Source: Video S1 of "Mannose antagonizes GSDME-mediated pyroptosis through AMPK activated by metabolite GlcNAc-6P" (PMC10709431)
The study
The authors study pyroptosis, a lytic form of cell death carried out by gasdermin proteins (here GSDME), and test whether the sugar mannose affects it. They use cancer and normal cell lines, mouse small intestinal organoids, mice and a small group of patients, with chemotherapy drugs such as cisplatin among the treatments.

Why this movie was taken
It is the cisplatin-only movie of a pair; the other adds 20 mM mannose. Organoids grown from mouse small intestinal crypts (genotype not stated for this movie) were kept in suspension in culture medium with cisplatin (20 µg/mL) and imaged live for 12 h. One panel: grey is transmitted light (labelled Oblique); red is propidium iodide (PI, 5 µg/mL), a dye that enters cells whose membrane is broken and stains nucleic acids, used here as the sign of pyroptosis. Scale bar 20 µm. Two clocks are printed; the Oblique clock runs from about 5 s to 12:00:10, while the last PI clock reads 13:08:34, a mismatch that is not explained.

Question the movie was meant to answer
Do the organoid's shape and PI staining change during cisplatin treatment, and if so, when and where?

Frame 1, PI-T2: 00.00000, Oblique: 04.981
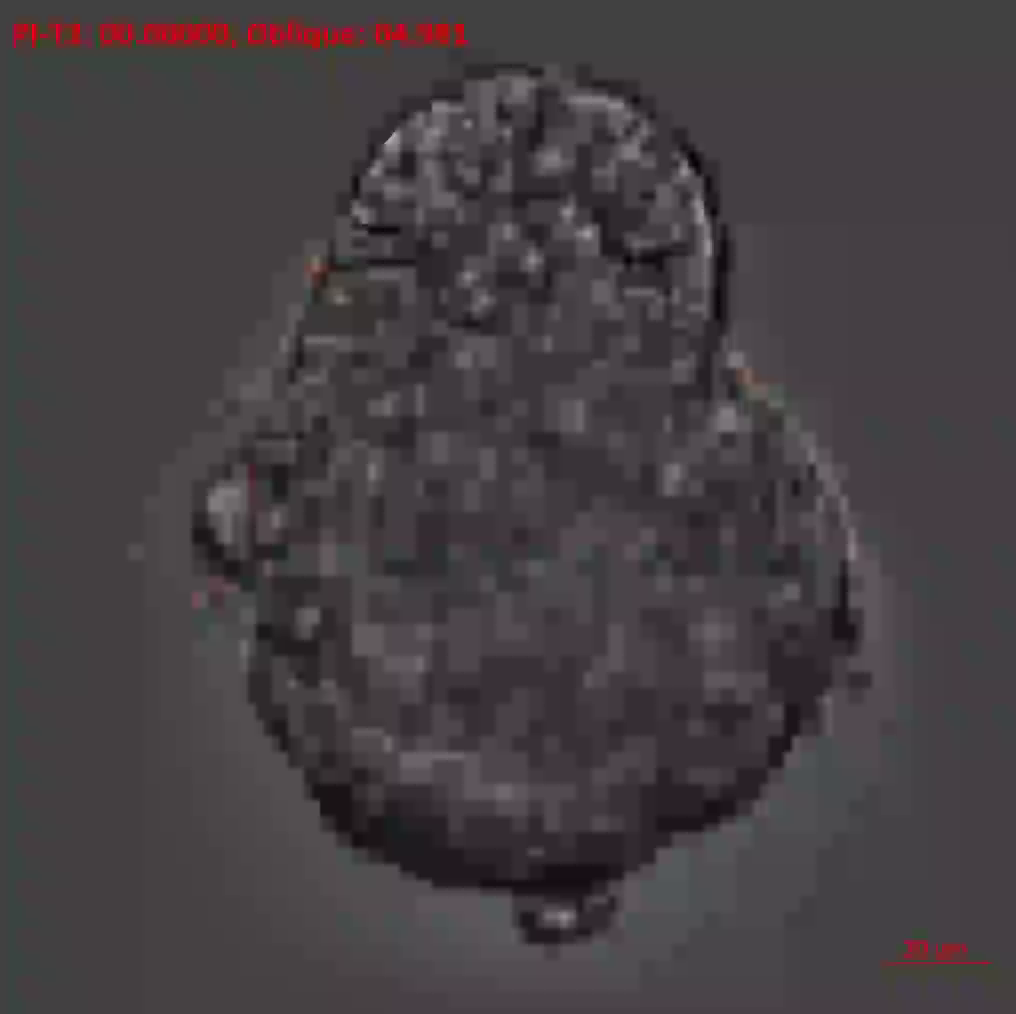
This organoid is a miniature gut lining grown from crypt cells: normally a single epithelial sheet sealed around a lumen, with stem and Paneth cells in crypt-like buds and absorptive and secretory cells over the rest. In the living gut, stem-cell division balances the shedding of old cells, and tight junctions keep the sheet sealed as cells leave. Cisplatin crosslinks DNA, and dividing crypt cells are especially vulnerable. In other cells, the damage can activate caspase-3, which cuts GSDME; the freed fragment forms membrane pores, so the cell swells and lyses. Cleavage need not be the cause of lysis, however: cisplatin-treated HeLa cells lyse just as completely without GSDME [PMC12697764]. PI then enters and stains nucleic acids, but it reports only membrane rupture, so it cannot by itself separate pyroptosis from other lytic death or late apoptosis.

At the start, the epithelium is largely intact. The organoid, roughly 120 by 160 µm, keeps a smooth, continuous outline, with a broad body and a coarsely granular dome that is probably a crypt-like bud, although cell types and the lumen cannot be resolved. PI is clear only in a few specks along the margin, at the flanks below the dome and beside a small side bulge, probably dead cells or debris present before the drug could act; the coarse opening image would hide weak signal inside. Small rounded bodies at the side and base may be shed or blebbing cells.

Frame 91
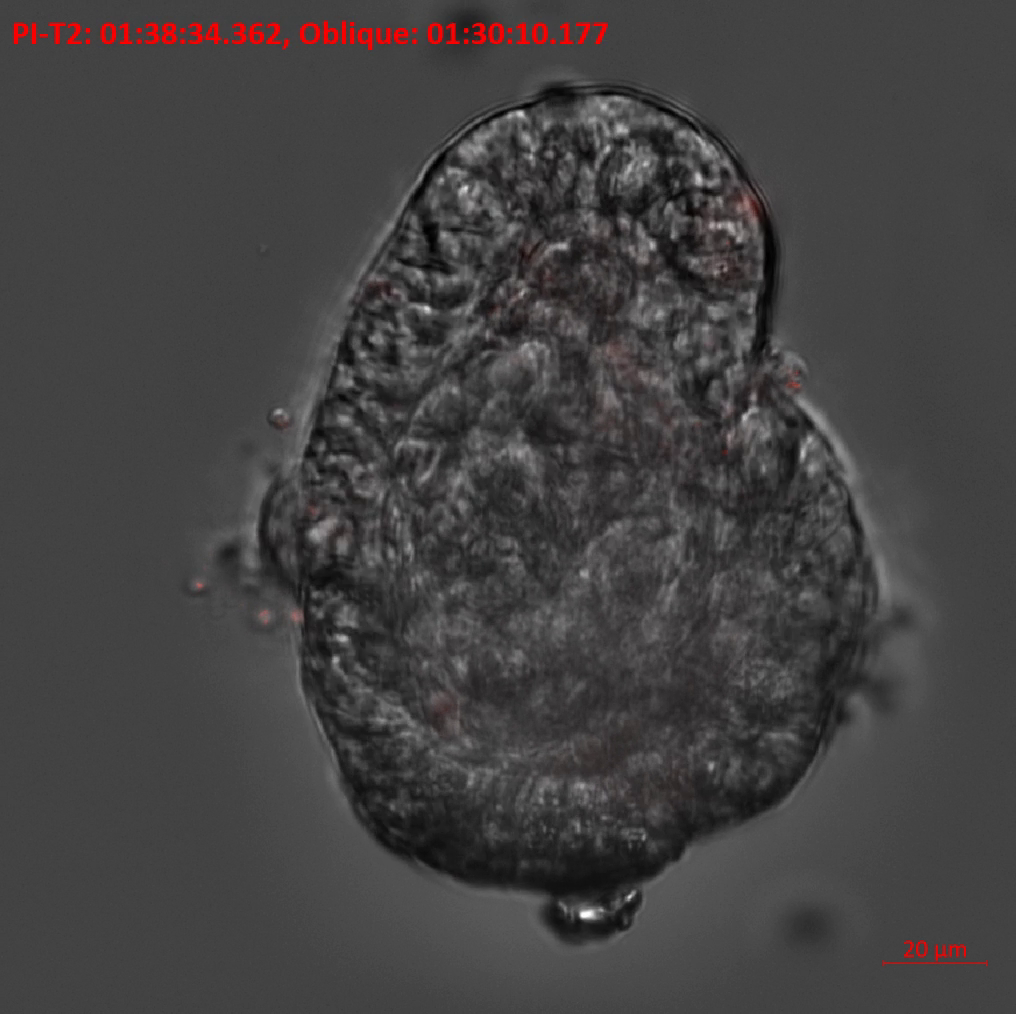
The epithelium is still holding together after about 90 minutes in cisplatin. The organoid shifts and leans slightly, but its overall size barely changes and its edge stays continuous, without general swelling or collapse. Along one flank, closely packed, elongated cells still form an ordered wall around a denser interior, which probably includes the lumen.

PI remains sparse. A granular, rounded cluster in the bud's shoulder carries weak signal by 16 minutes; later a small patch brightens at its outer edge, then fades somewhat, so only a few cells there are likely leaky or dead. Faint interior signal probably marks dead cells shed into the lumen, though overlapping layers prevent certainty. Because both were visible so early, they probably predate the drug's effect, and the blurred opening image likely hid them.

This lag fits cisplatin's biology: DNA adducts and damage signalling usually take hours to activate caspases and, where it occurs, GSDME cleavage.

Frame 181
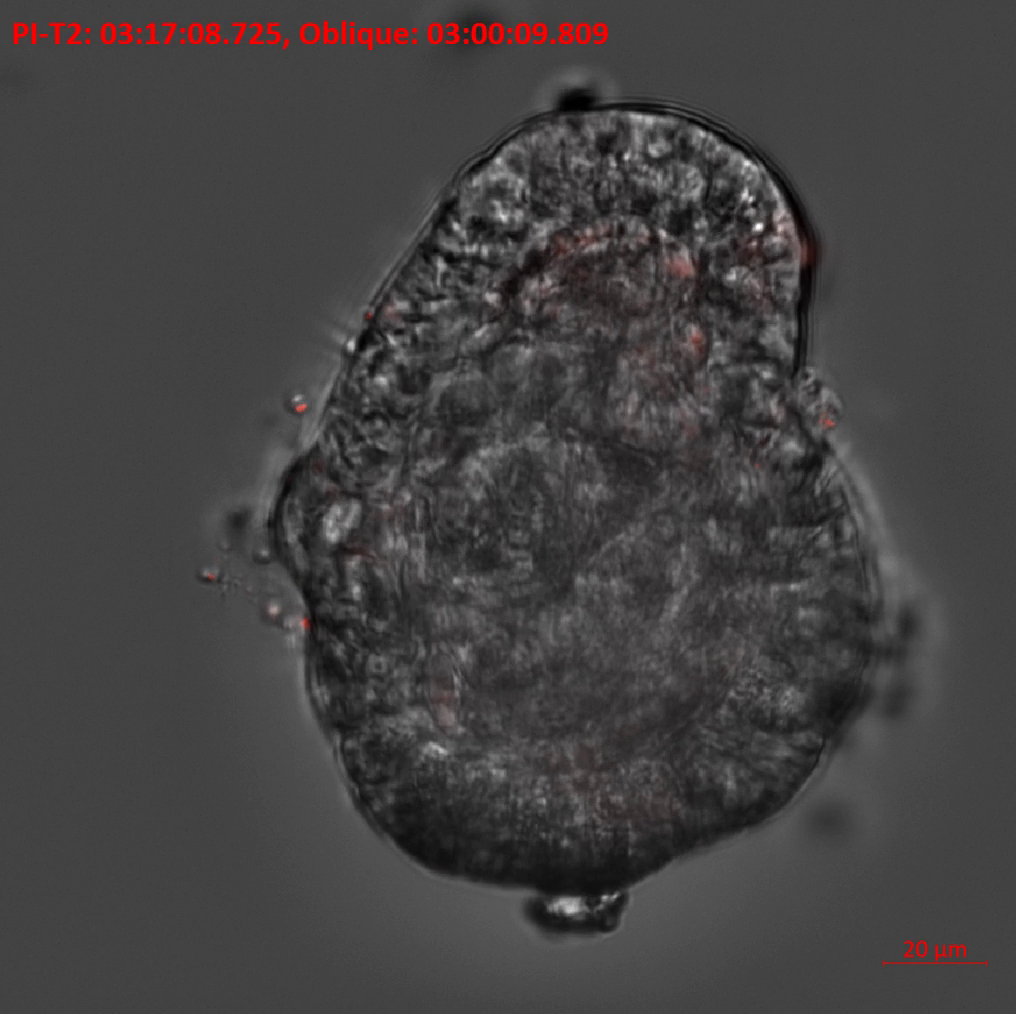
The outer epithelium still holds at three hours, while dead or leaky material becomes more evident inside the bud. From about 1 h 55 min to 2 h 30 min on the Oblique clock, PI roughly doubles along an arc beneath the dome's cell layer and in a few patches toward the neck, then holds steady. This arc probably follows the apical, lumen-facing border, where dying cells are normally extruded, so some may be collecting there without breaching the wall. New cell lysis would look similar, as would dye slowly reaching older luminal debris or a slight turn of the organoid bringing it into focus.

In the bud's shoulder, the granular cluster loses its rounded outline and small refractile granules appear, perhaps from cells breaking down or Paneth-cell granules coming into view. The PI patch at its outer edge fades almost to background between about 2 h and 2 h 30 min, then returns as a blur on the outer side of the shoulder, so it is probably dead material at the surface moving through focus rather than being cleared. With overall size nearly unchanged and the broad body showing little PI, there is no sign of widespread lysis.

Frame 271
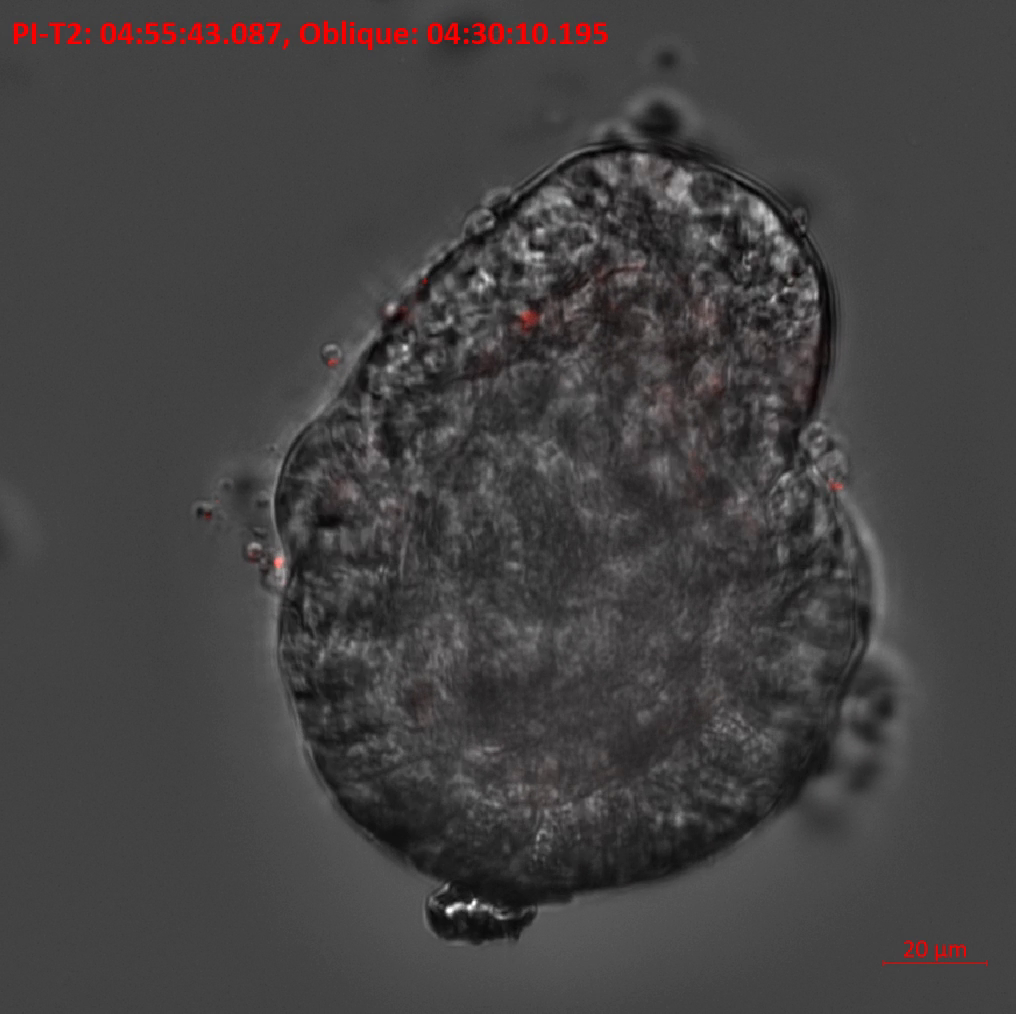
Cell death remains local, but one inner site in the bud now stands out. At the flank end of the arc beneath the dome, a faint PI patch appears around 4 h on the Oblique clock, brightens into a compact spot about 4 µm wide by 4 h 16 min, and persists. That size suits one shrunken nucleus or nuclear fragment, so probably a single cell has become leaky at or near the luminal border, though its mode of death is unclear. The blurred PI patch on the shoulder's outer side widens, then vanishes between about 4 h 8 min and 4 h 20 min as the bud leans, and the rest of the arc dims too. Leaving focus explains this better than clearance, and weakens the arc as evidence of accumulating death.

From about 3 h 44 min, small rounded bodies become visible along the bud's outer surface, mostly without PI. If the epithelium keeps its usual apical-in polarity, these could be basal blebs or cells leaving outward, although turning could also reveal older debris. The outline stays continuous and slightly shorter, again possibly from tilt, with no general swelling.

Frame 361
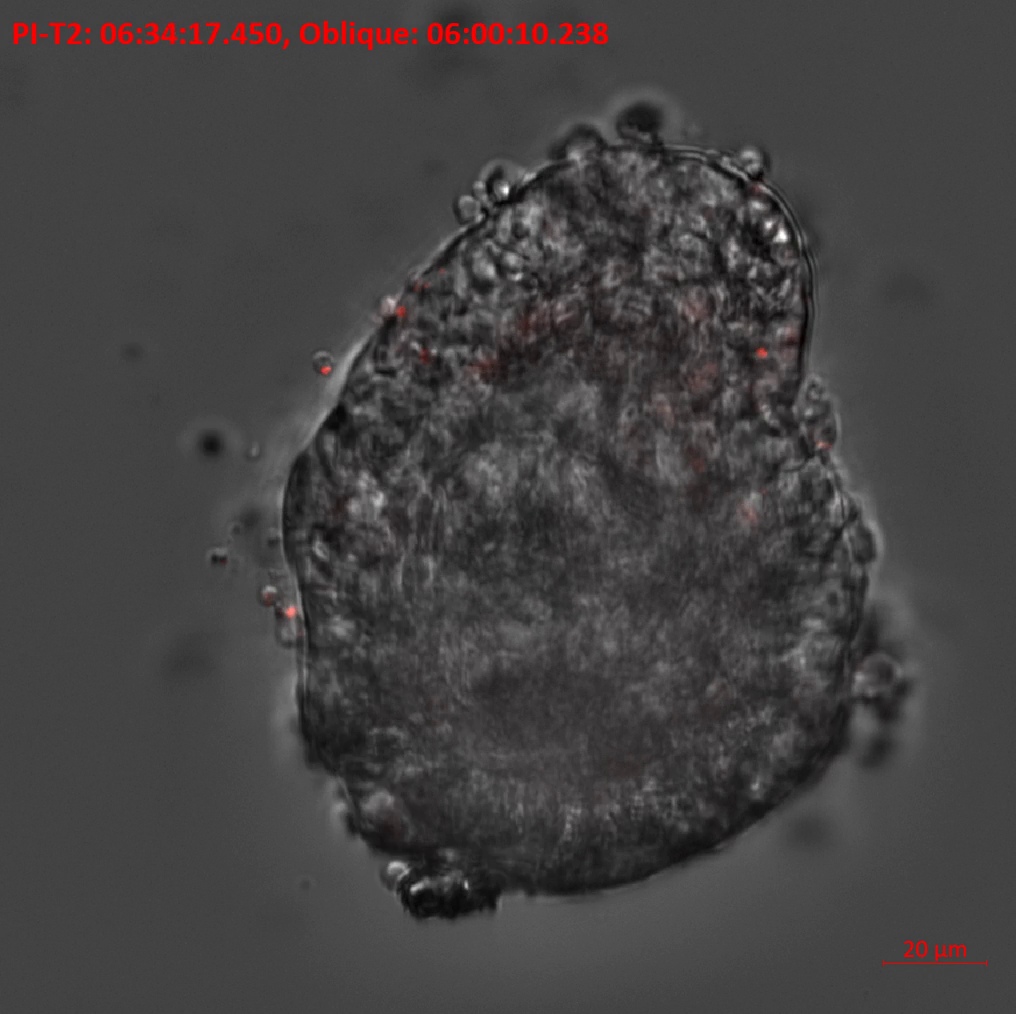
The bud's epithelium is now losing its smooth surface, as rounded bodies about 4-6 µm across multiply along its outer face and appear near the organoid's base. Appearing at several separate sites, they make older debris turning into view a weaker explanation, although their clarity at 6 h on the Oblique clock probably owes something to focus. Most lack PI, so they could be blebs or small dying cells with intact membranes; blebs without nucleic acid would stay dark even if leaky.

Membrane failure is still scattered. On the bud's flank, a site beside one small rounded body brightens with PI from about 5 h to 5 h 30 min and persists, probably a cell or fragment rupturing at the outer surface. A PI spot also appears inside the opposite shoulder by 5 h 44 min. The inner spot dims by 4 h 54 min, returns to full strength at 5 h 14 min, then fades into a diffuse patch by about 5 h 40 min; its return points to movement through focus rather than nuclear breakdown. The broad body stays nearly PI-free and overall size barely changes, so stress is concentrated in the bud, without widespread lysis.

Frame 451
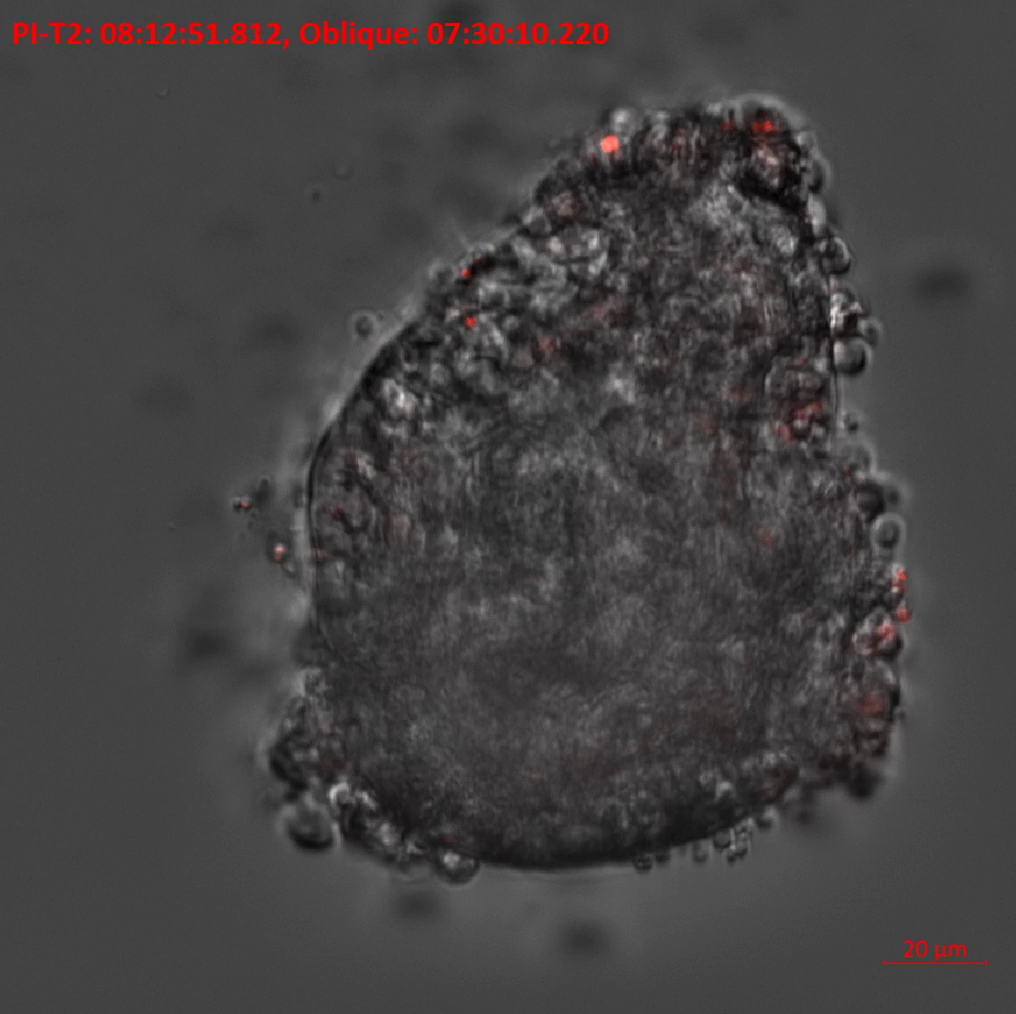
Membrane failure now spreads along the bud's outer wall. PI appears along one side of the dome by 6 h 30 min on the Oblique clock, becomes a bright streak by 6 h 44 min, then breaks into several spots as the smooth edge turns ragged. Rounded bodies at the tip enlarge to roughly 10-12 µm by 7 h, and a bright, compact PI spot lies near one of them from 7 h 16 min. Swelling before rupture would fit GSDME pores letting in ions and water, though I cannot follow one cell throughout, and blebbing apoptotic cells that later leak could look similar.

Damage is also spreading beyond the bud: a rounded, PI-weak cluster forms inside the neck, PI spots gather on the adjoining body flank from 7 h, and mostly dark bodies multiply along the base. The body's core stays nearly PI-free and the organoid does not swell as a whole, so cells are probably failing individually, mainly at the surface, as accumulated damage crosses a death threshold. The tapered bud may reflect cell loss, tilt, or both.

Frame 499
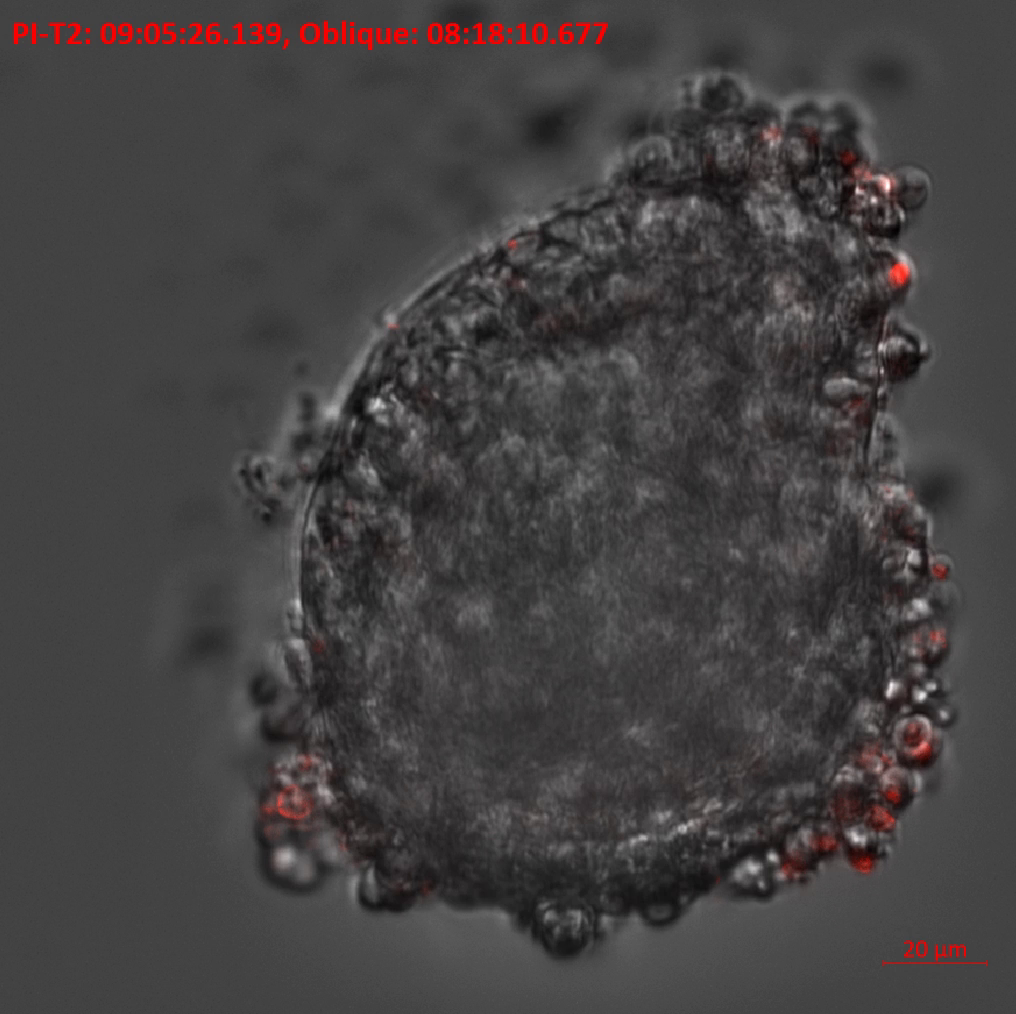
Cell death is now concentrating in a rim of rounded cells and fragments around the organoid. On the body flank below the neck, PI spreads from a few spots into a chain of leaky bodies by 8 h 18 min on the Oblique clock. At the opposite basal corner, one cell or nucleus probably becomes leaky under observation: a body 6-7 µm across has little or no PI at 8 h 4 min, a faint rim at 8 h 6 min and a bright closed ring at 8 h 8 min, which then stays. The cluster around it was already resolved, so refocusing is the weaker explanation. A ring fits chromatin condensed against the nuclear envelope, an early apoptotic change, although dye in a cell's rim could look the same. A neighbour about 10 µm across stays dark or nearly so throughout, so rounding may precede rupture.

The tip's bright PI spot dims at 7 h 42 min, returns by 7 h 48 min and is lost at 7 h 52 min, as expected of movement through focus; as it leaves, another appears on the opposite flank and stays bright to 8 h 18 min. Beneath the rim, a smooth boundary still encloses the PI-poor core, suggesting outward shedding. Suspended gut organoids, mouse ones included, can turn apical-out, in human ones as early as 8 h after leaving their matrix [PMC6391775]. That would make this ordinary extrusion, but polarity is unknown here. The bud broadens again, so its earlier taper probably owed more to tilt than cell loss.

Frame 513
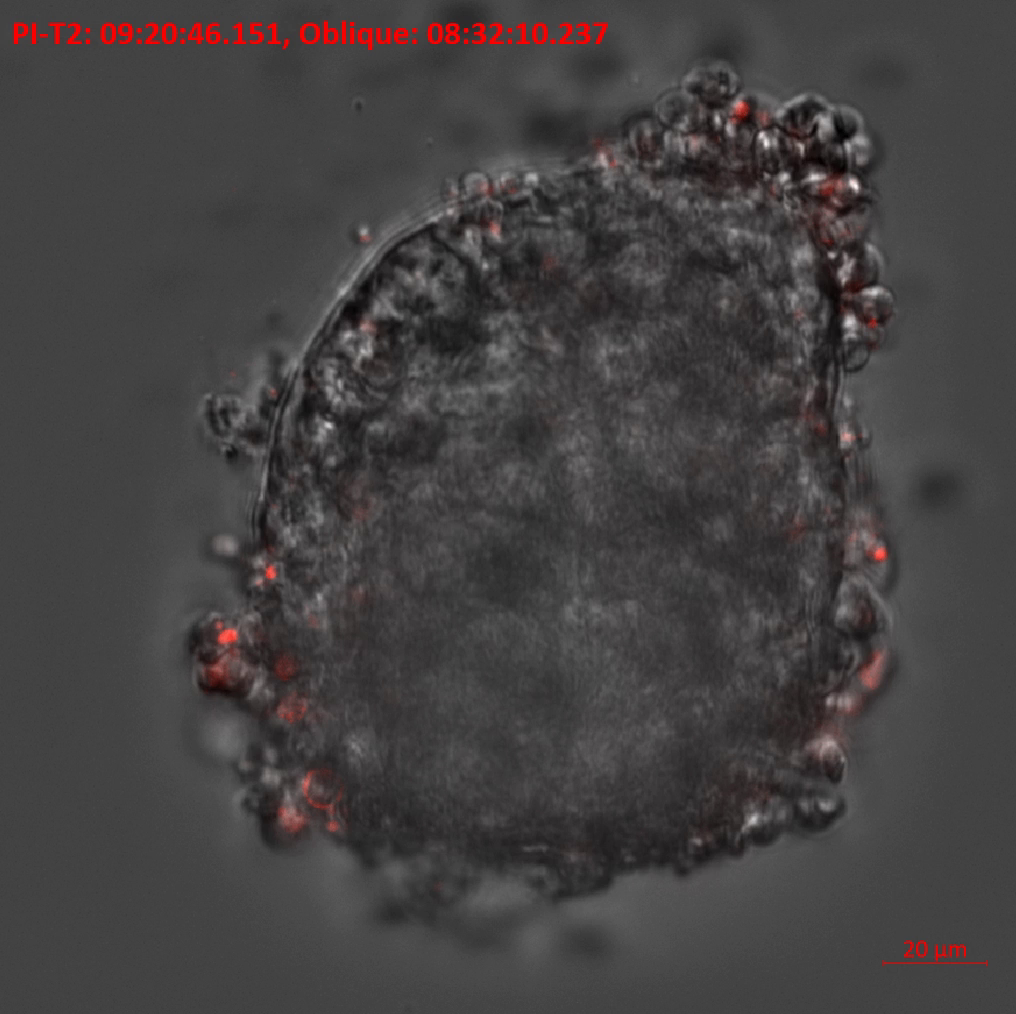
Lysis in the rim now exposes whole nuclei to PI. Along the lower body flank, rounded discs about 5 µm across stand out by 8 h 24 min on the Oblique clock, joined by a lobed cluster and a crescent about 6-7 µm long by 8 h 28 min. The lobes suggest fragmenting nuclei, and the crescent either condensed chromatin or a nucleus pressed aside in a swollen cell. Apoptotic nuclear breakdown followed by rupture would fit caspase-3 cutting GSDME, but also ordinary late apoptosis.

Most of that signal dims by 8 h 32 min as the base blurs and the organoid turns, so leaving focus is likelier than clearance. The same turn may reveal the stronger PI at the opposite basal corner and small PI-marked bodies on the previously smooth shoulder. The bright spot on the bud's flank also fades within minutes.

The core stays PI-poor behind a mostly continuous boundary without general swelling, so the organoid is still losing cells from its surface rather than bursting.

